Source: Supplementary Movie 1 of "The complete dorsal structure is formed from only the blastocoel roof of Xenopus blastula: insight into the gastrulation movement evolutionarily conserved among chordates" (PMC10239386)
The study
The authors cut defined regions from Xenopus laevis embryos and let the rest develop, to ask which regions are needed to build the dorsal body (head, trunk, tail).

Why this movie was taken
It belongs to the stepwise deletion series. At an early gastrula stage the authors call ACE (anterior contact establishment), the blastocoel roof and the ventral two-thirds of the marginal zone were removed with fine forceps, and the remainder was cultured in 1x Barth's solution. The view is a colour time-lapse of whole specimens on a blue background, without fluorescent markers. Two specimens share one field: the cut one appears to be on the left and an intact one, presumably the unoperated control, on the right; neither is labelled. No clock or scale bar is visible; frame interval and total duration are not stated.

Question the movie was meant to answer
How does an embryo lacking these regions develop, compared with an intact one?

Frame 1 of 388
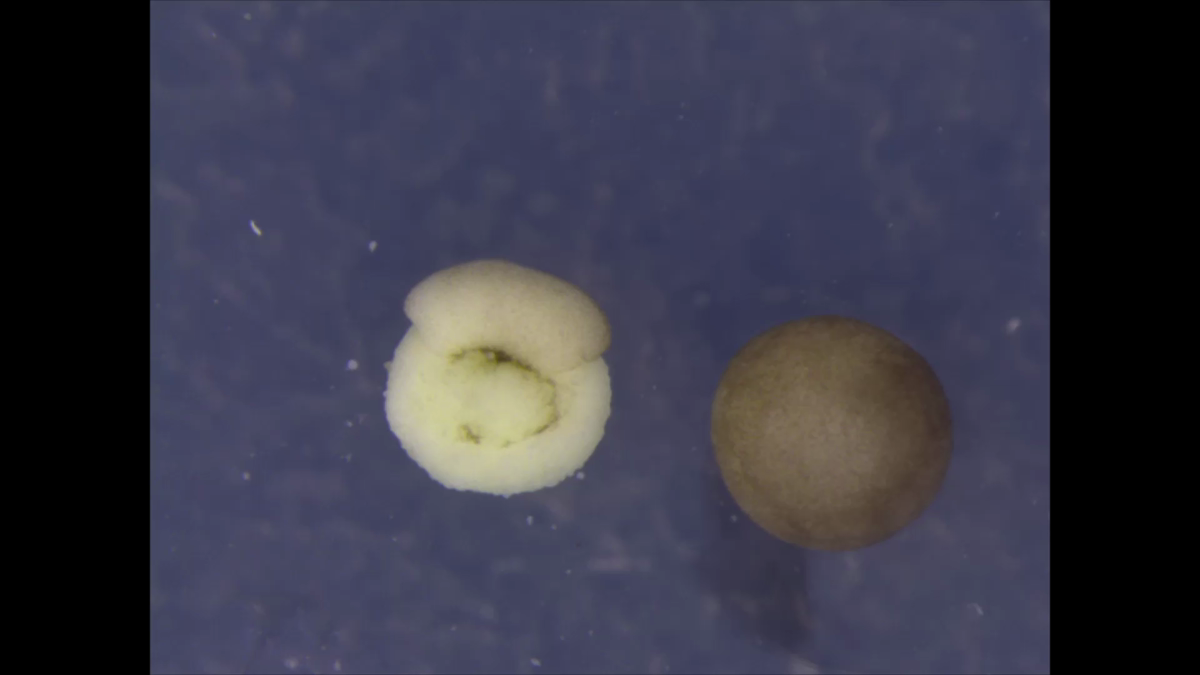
This is a pair of *Xenopus* gastrulae, one reduced to its dorsal marginal zone and yolky vegetal mass, the other apparently left whole. In a normal gastrula, vegetal endoderm rotates inward, mesoderm involutes around the blastopore lip, and the dorsal marginal zone, which contains the Spemann organizer, converges and extends to build notochord and somites while inducing neural tissue above it. The blastocoel roof normally supplies ectoderm and a fibronectin-lined substrate for migrating mesendoderm, and the ventral and lateral marginal zone supplies further mesoderm and helps close the blastopore. Removing both asks whether the dorsal remainder can still organize and elongate a body axis.

The operated embryo has just begun this test. A smooth, lightly pigmented cap, probably the retained dorsal marginal zone with adjoining ectoderm, sits against pale endoderm whose rough edge suggests yolk cells exposed by the cut. A dark, broken ring marks the blastopore, most likely pigment concentrated at the constricted apices of bottle cells; it is strongest beside the cap, consistent with the dorsal lip, and encloses the yolk plug. The intact embryo is still a sphere and shows its pigmented animal ectoderm, so its blastopore is out of view and the two cannot yet be compared for gastrulation progress. Neither has a visible axis.

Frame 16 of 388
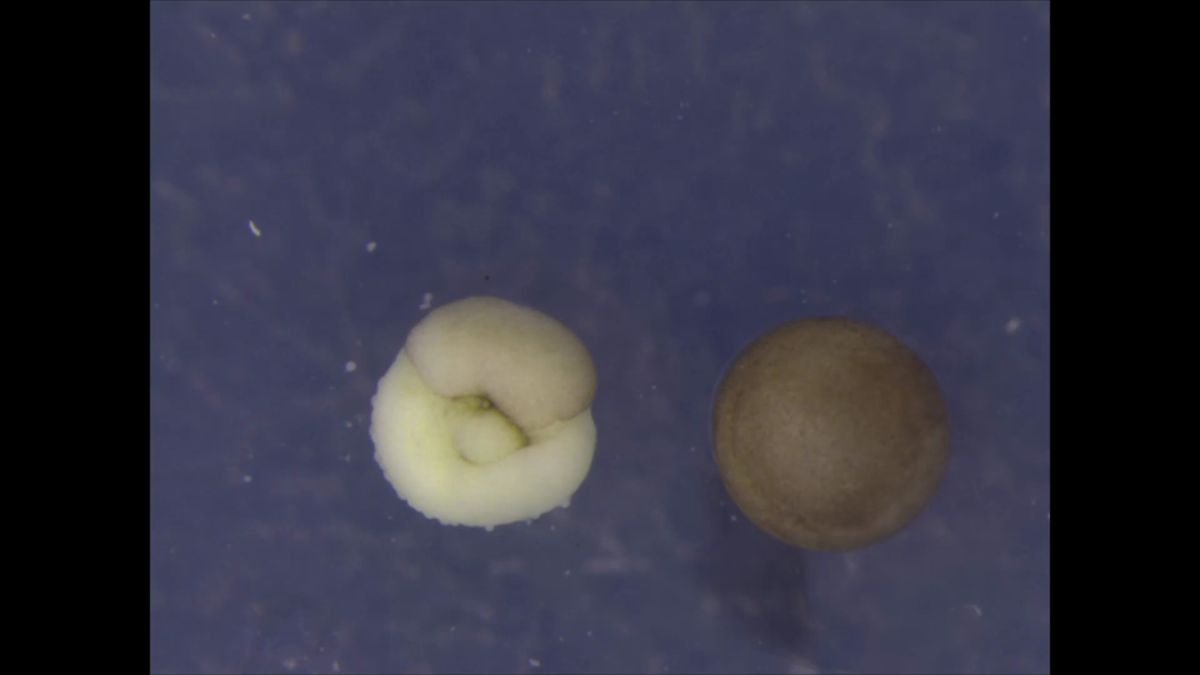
The dorsal remainder is still gastrulating: its blastopore narrows even without a blastocoel roof or most of the ventral marginal zone. The dorsal lip advances across the vegetal cells, so the pigmented cap now reaches the edge of a smaller, rounder yolk plug. The cap also becomes slightly narrower across and longer toward the blastopore. This fits early convergence and extension of dorsal tissue, together with mesoderm rolling inward beneath the lip, although tilting of the explant could add to the apparent change and internal movements cannot be seen.

Pale vegetal cells close in from the opposite side as well, and the pigment there shrinks and has largely faded by the end, probably because bottle cells are being drawn inside or covered. Since most of the ventral ring is gone, this side may be closing by endodermal rearrangement or contraction of the cut surface. The intact embryo remains spherical with its blastopore hidden, so closure rates cannot be compared.

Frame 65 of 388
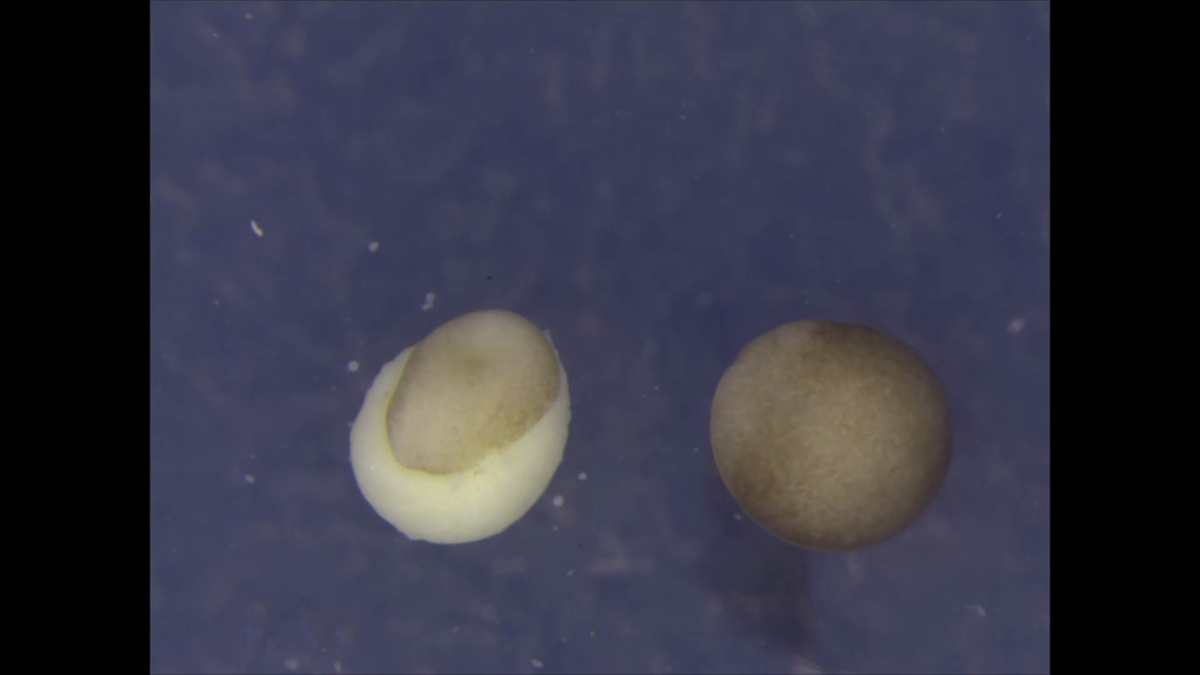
The dorsal remainder has closed its blastopore and is now elongating. The yolk plug first shrinks to a small oval, then to a dark slit beneath the dorsal lip, and soon disappears. The pigmented dorsal sheet then changes more slowly from a broad cap to a longer, narrower oval. This strengthens the case for convergent extension, in which cells intercalate toward the midline, probably in both the involuted mesoderm and the overlying prospective neural tissue. Pale endoderm emerging behind the cap suggests that the explant also tilts, so the shape change cannot all be attributed to elongation.

The exposed endoderm keeps its knobbly margin of rounded cells for most of the interval, then becomes smooth late, perhaps as surface cells adhere more tightly and the wound contracts. It remains largely uncovered, since little ectoderm is left to spread by epiboly. The intact embryo stays nearly spherical; its shifting pigment pattern may reflect rotation or internal gastrulation movements, but no axis is visible.

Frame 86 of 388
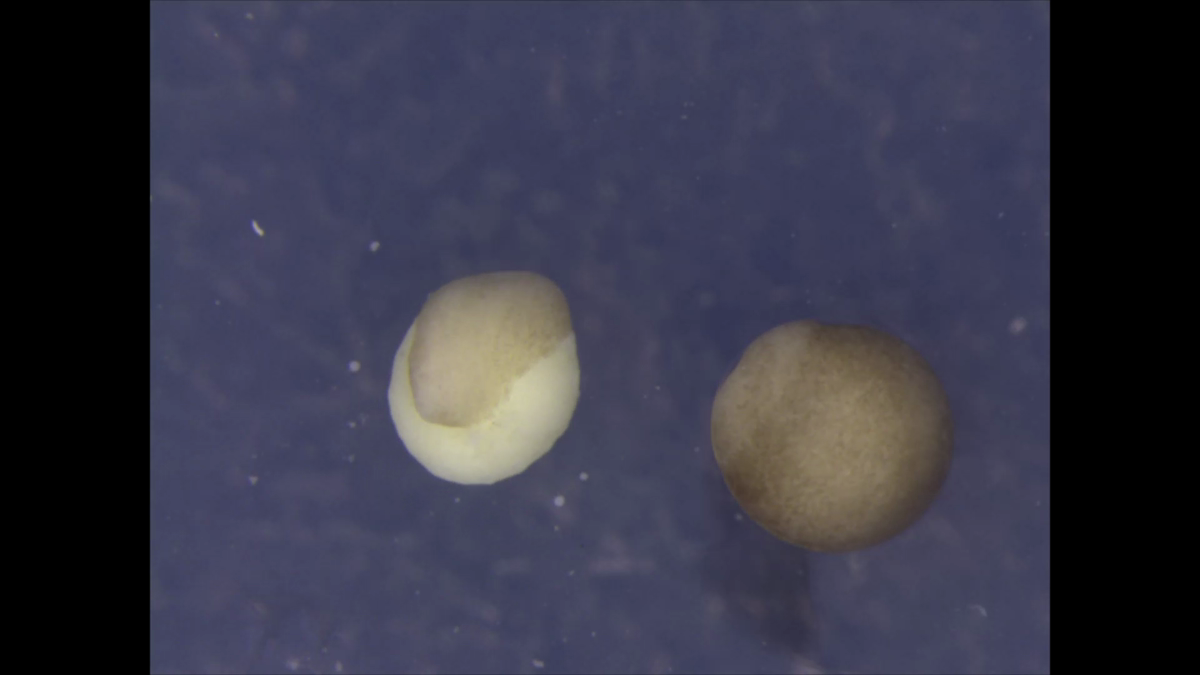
The dorsal remainder is mainly compacting and reshaping over this interval. Its outline shrinks by roughly a fifth in area, gradually, and the bare endoderm and the pigmented sheet shrink nearly in proportion, so the endoderm still makes up a little over two fifths of the visible surface. This is not epidermis or dorsal tissue spreading over the yolk. More likely the whole explant is rounding up into a thicker body as its cells pack more tightly, perhaps helped by contraction at the cut margin. The explant is also rolling: a faint depression in the pigmented sheet shifts to the far edge and passes out of view.

The pigmented sheet narrows by about a tenth without lengthening, and its far end changes from rounded to blunt, with a shoulder where it meets the endoderm. Stiffening, extending axial mesoderm beneath could push out such an end, although the new viewing angle could also reveal it. No neural folds are visible.

The intact embryo gradually develops a shallow indentation beside a paler patch on one margin, its first clear departure from a sphere. This may be early flattening of the neural plate, but its orientation is too uncertain to stage it.

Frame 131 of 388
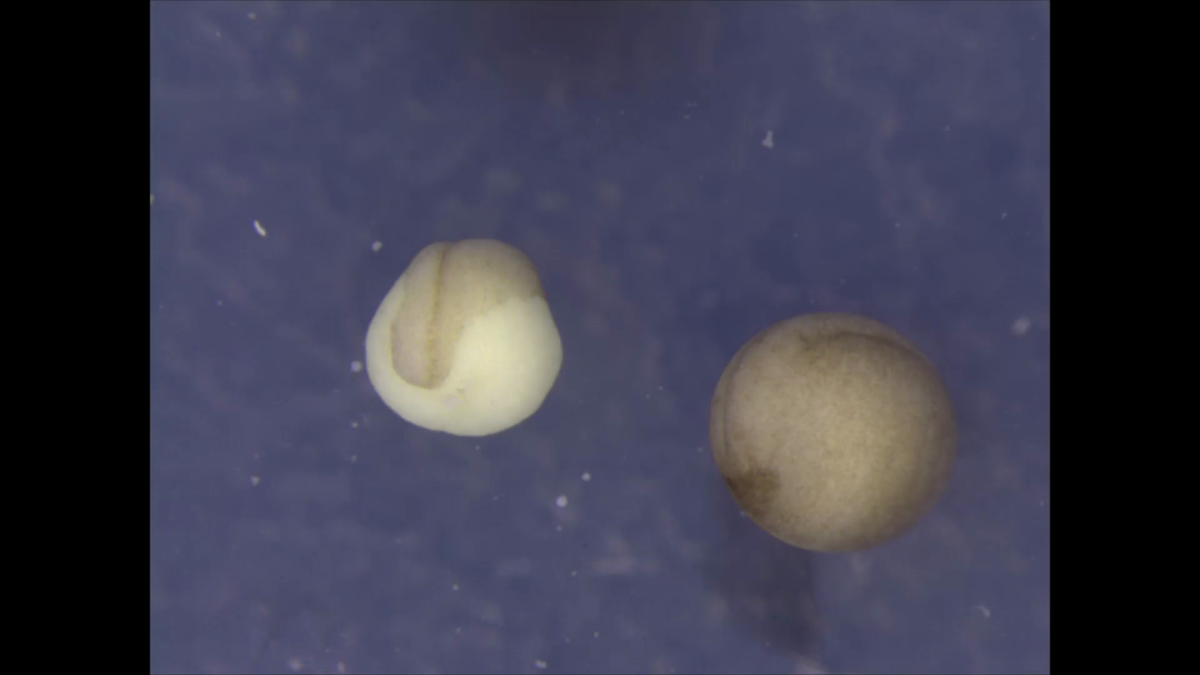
The dorsal remainder is now neurulating, so it has formed a midline without a blastocoel roof or most of the ventral marginal zone. The pigmented sheet narrows by about a fifth while keeping its length; a faint dark line appears along much of it a little past the middle of the interval and sharpens into a groove that notches the far outline. Neural plate cells are probably constricting apically, which concentrates surface pigment as the plate bends, while convergent extension narrows it. This implies that the retained organizer tissue has patterned the overlying ectoderm, although notochord and somites cannot be seen. Endoderm bulges broadly beside the narrowing strip, probably because too little ectoderm remains to enclose it, though some of the asymmetry may come from rolling.

The intact embryo neurulates over the same period. A dark arc forms inside its paler, indented region near frame 100, and as the indentation fills out the arc straightens within about a dozen frames into a line along the margin, followed by a second furrow farther along the body. This supports reading that region as the neural plate, with folds rising and drawing together at its anterior end. Beside it, surface pigment condenses into a dark patch whose identity is still uncertain. Its outline also swells by about 5%, perhaps through fluid uptake. Neurulation thus seems roughly concurrent in the two.

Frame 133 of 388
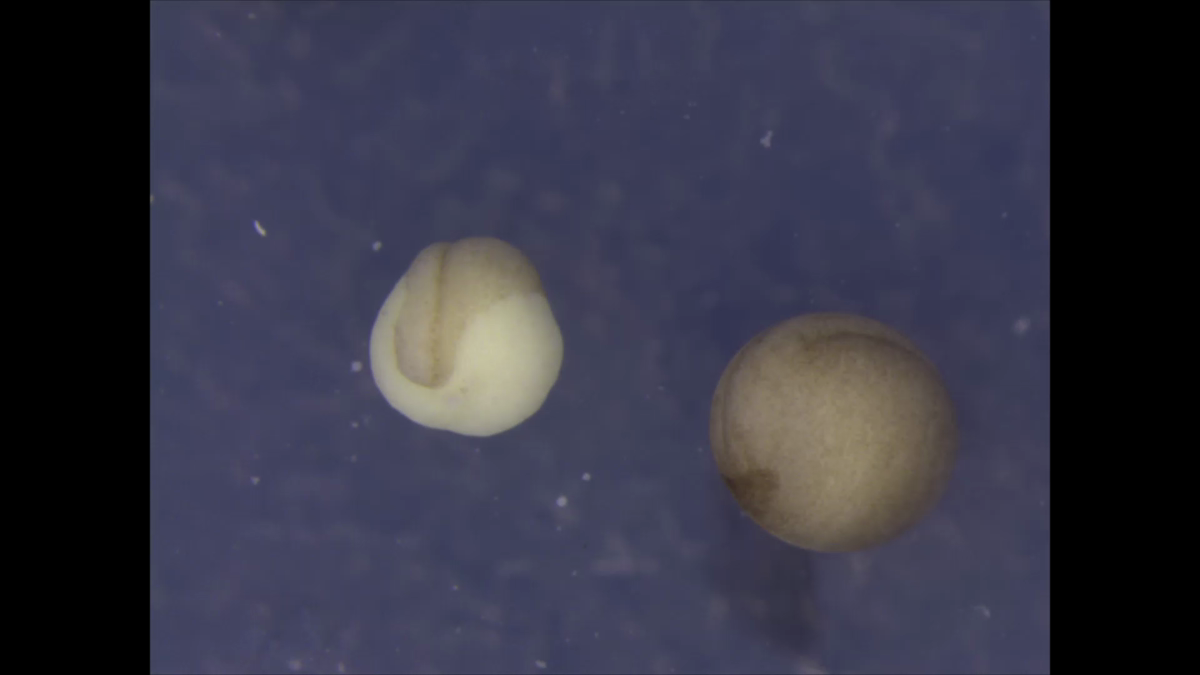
Neither embryo visibly enters a new phase over this short interval. In the dorsal remainder, the midline groove keeps its length and still notches the far end, and the pigmented sheet keeps its border with the bare endoderm. The outline narrows very slightly on the side nearest the groove, too little to separate continued convergence from a small roll. Both specimens look darker because the illumination dropped, so this is not new pigment gathering at constricting apices.

The groove's persistence suggests that neural plate bending is slow compared with the time between frames, and that the groove is a stable fold rather than a passing crease. A surface view cannot tell whether it is still a narrow open trough or already has folds touching over it. The intact embryo likewise keeps its marginal furrows and dark patch unchanged, so this interval adds nothing to the comparison of their timing.

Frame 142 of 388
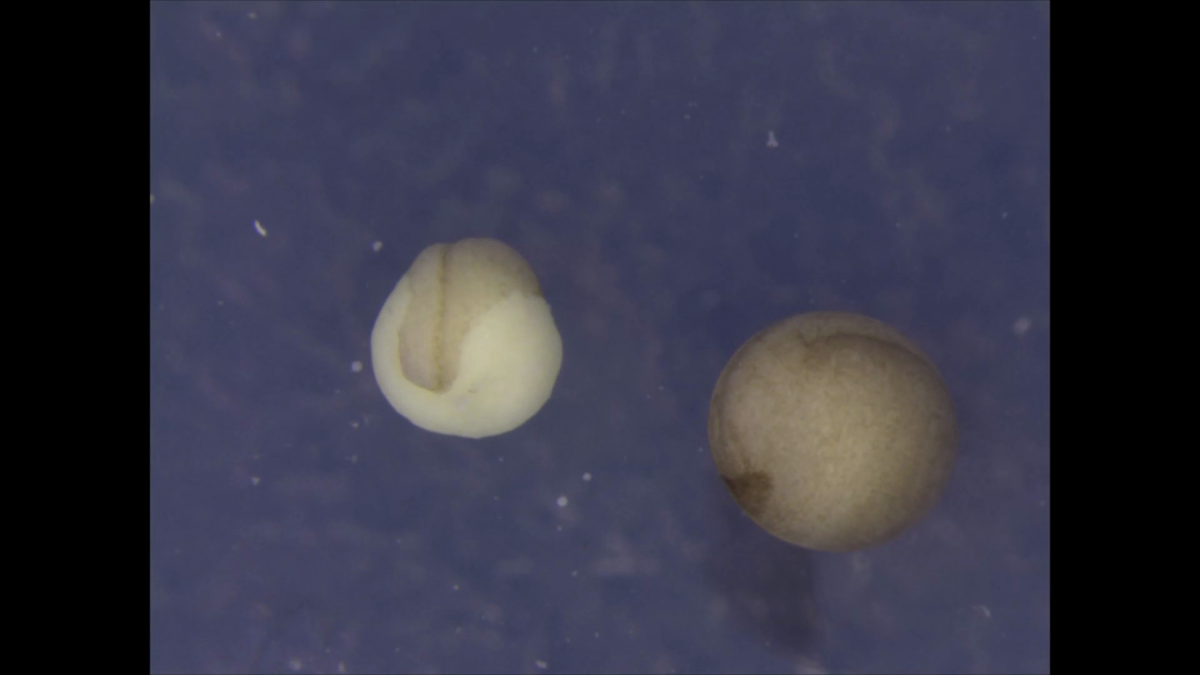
The dorsal remainder continues to neurulate slowly, with its pigmented sheet apparently narrowing a little toward the midline. The border on the thinner endodermal side moves slightly inward, and the sheet's near tip reaches marginally farther over the endoderm, which fits continued convergent extension. The midline groove shifts the same way, however, so a small roll could account for much of this. The groove remains continuous and becomes a slightly finer, straighter line, perhaps as its walls draw together. The bare endoderm is still not being covered.

In the intact embryo, the dark patch gradually becomes smaller, darker and more compact while the marginal furrows persist. Its surface cells may be constricting apically and concentrating pigment; a forming cement gland is one possibility, but slight turning toward the margin could also foreshorten it.

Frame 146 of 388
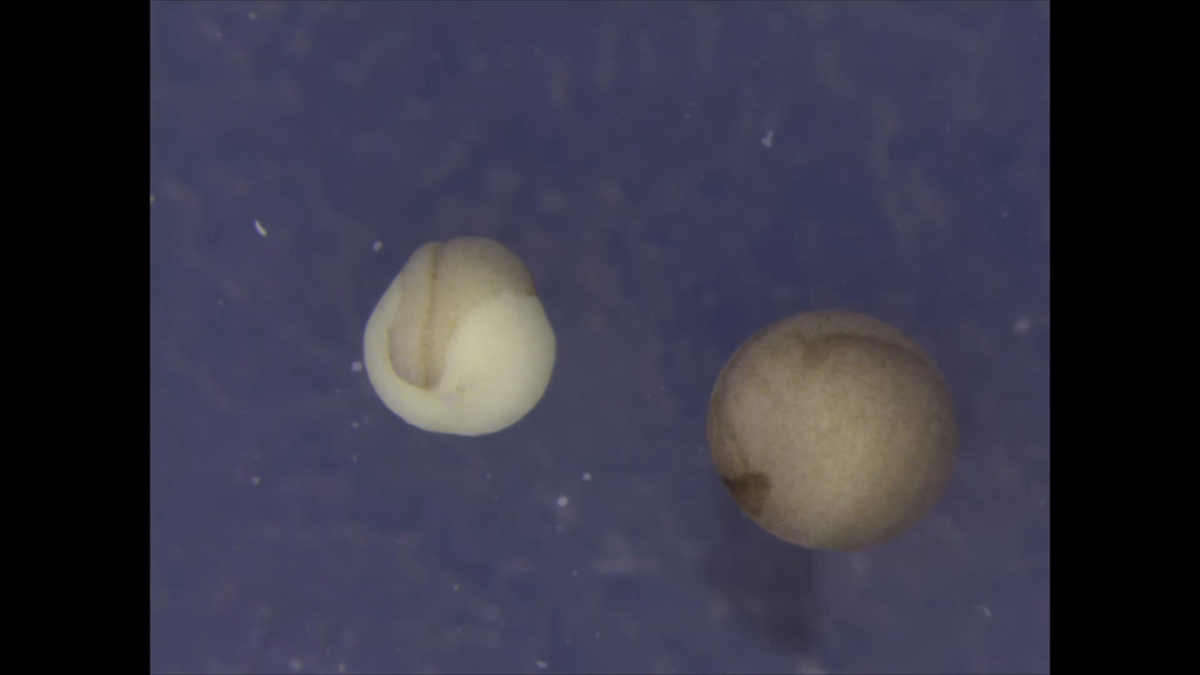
The dorsal remainder continues neurulating, but little progress can be resolved over this short interval. The whole explant drifts a little and its groove leans slightly. The strip of pigmented sheet between the groove and the thinner endodermal side looks marginally narrower, while the other half keeps its width near the tip. Convergence should draw in both halves, so a small roll toward the thinner side is the simpler explanation. This also weakens the narrowing I read as convergent extension in the last note.

The groove stays continuous and keeps its beaded pigment, so the cells along the midline remain tightly constricted or in contact. The sheet's near tip is the former dorsal lip, whose edge has stayed in view since it covered the yolk plug, so this end should be posterior. A small pigment fleck and a pale spot persist in the endoderm just beyond it. They have kept this place beside the lip since about frame 60, when they emerged near where the last of the blastopore had disappeared, so they probably mark its closed remnant. The endoderm remains uncovered.

The intact embryo keeps its marginal furrows and compact dark patch, with no clear advance.

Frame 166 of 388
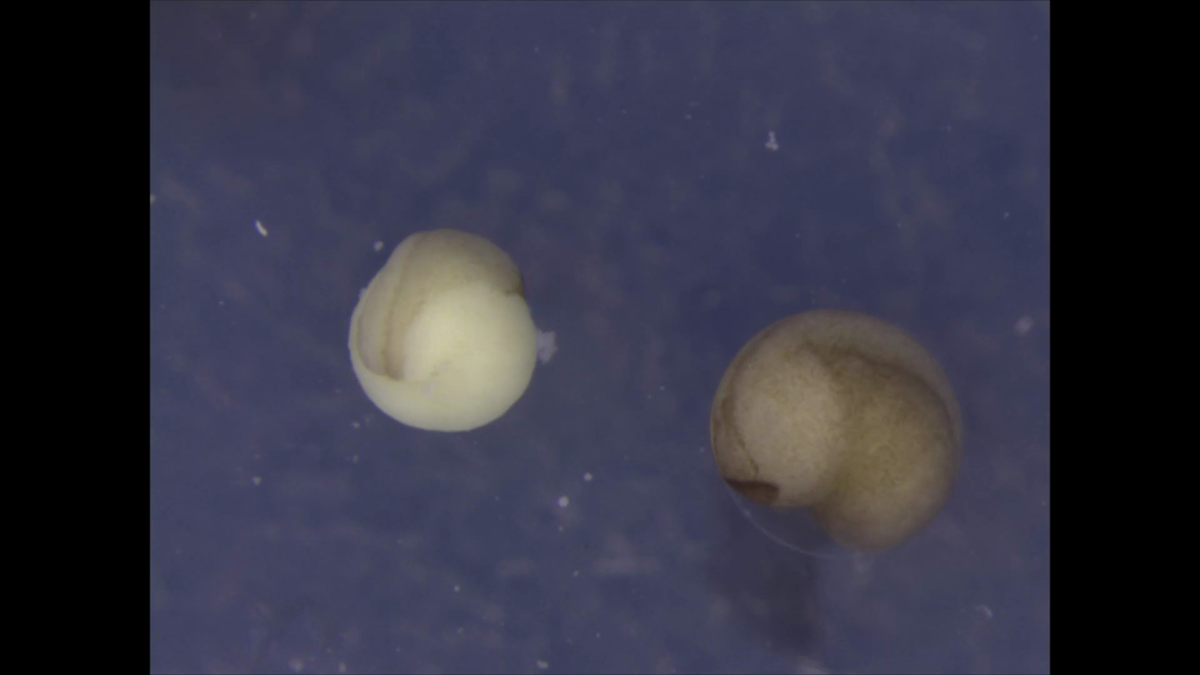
The intact embryo abruptly deflates inside its vitelline envelope, whose transparent arc now shows across a new fluid-filled gap. Between two consecutive frames, 150 and 151, it goes from filling this sphere to being kidney-shaped and loses about 5% of its projected area; the notch beside the dark patch then deepens slowly. Its furrow, head lines and dark patch keep nearly the same positions across the step, so it did not simply turn. This fits the collapse of the archenteron, in which late neurulae expel archenteron fluid through the blastopore after stage 20 (PMC10182286), although the blastopore is out of view here. The slower deepening fits axial bending and elongation in a confined space. The round outline before this step was therefore partly imposed by fluid filling and the envelope. The patch's position on a rounded, head-like lobe strengthens the cement gland interpretation.

The dorsal remainder shows no comparable step. It keeps its groove but rolls toward its thinner side, mostly at the end, so its apparent narrowing says little. As it shifts, ragged material comes into view from under its bare endoderm, possibly shed cells that had collected beneath it. The endoderm remains uncovered.

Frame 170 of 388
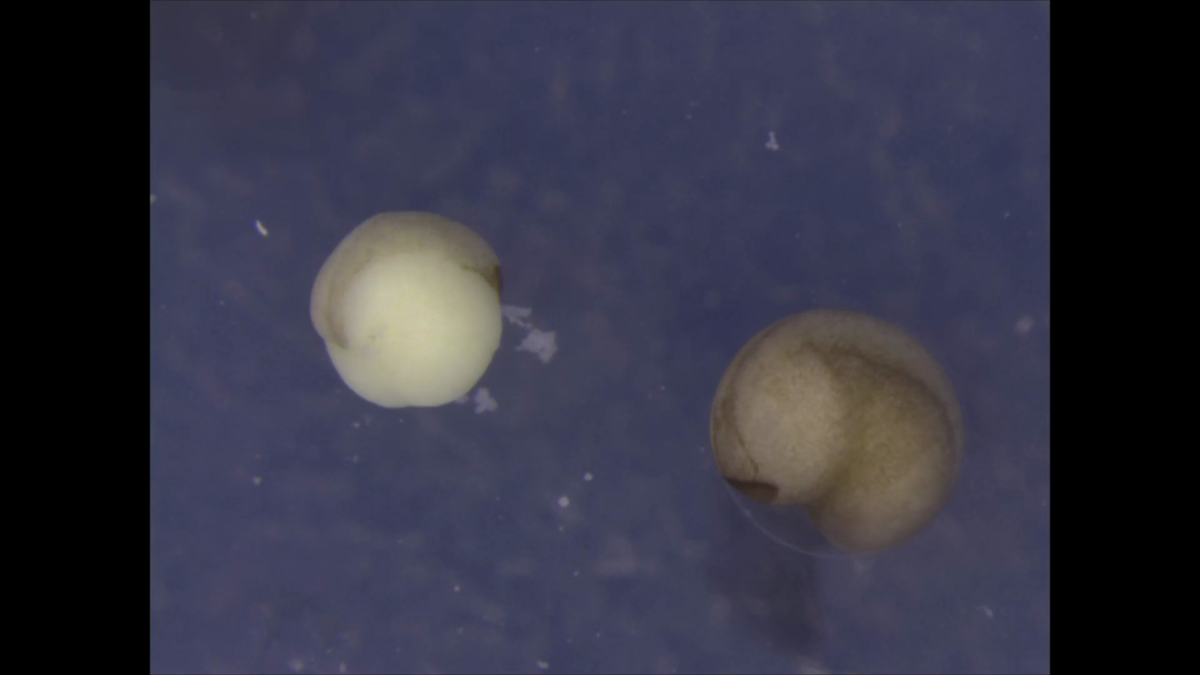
The dorsal remainder rolls and glides across the dish, turning its axis from top view toward profile. The midline groove moves nearly to the outline, the endodermal strip beyond it passes out of view, and more bare endoderm faces us, so this is turning rather than new growth or endoderm spreading. The intact embryo stays put, which argues against a shifted stage. Beating epidermal cilia could drive such motion, as in later *Xenopus* embryos, but loss of contact with the dish or a fluid current would also explain it.

In profile, the dorsal tissue arches over a rounded endodermal mass, and its near tip forms a small step above it. A dark patch at the opposite end, already partly visible, turns further into view. It may be a cement gland, making that end anterior, or pigment gathered at the cut margin.

The ragged material stays behind as the explant moves off, so it was not firmly attached; whether it was shed remains unclear. The intact embryo keeps its bent shape and dark patch.

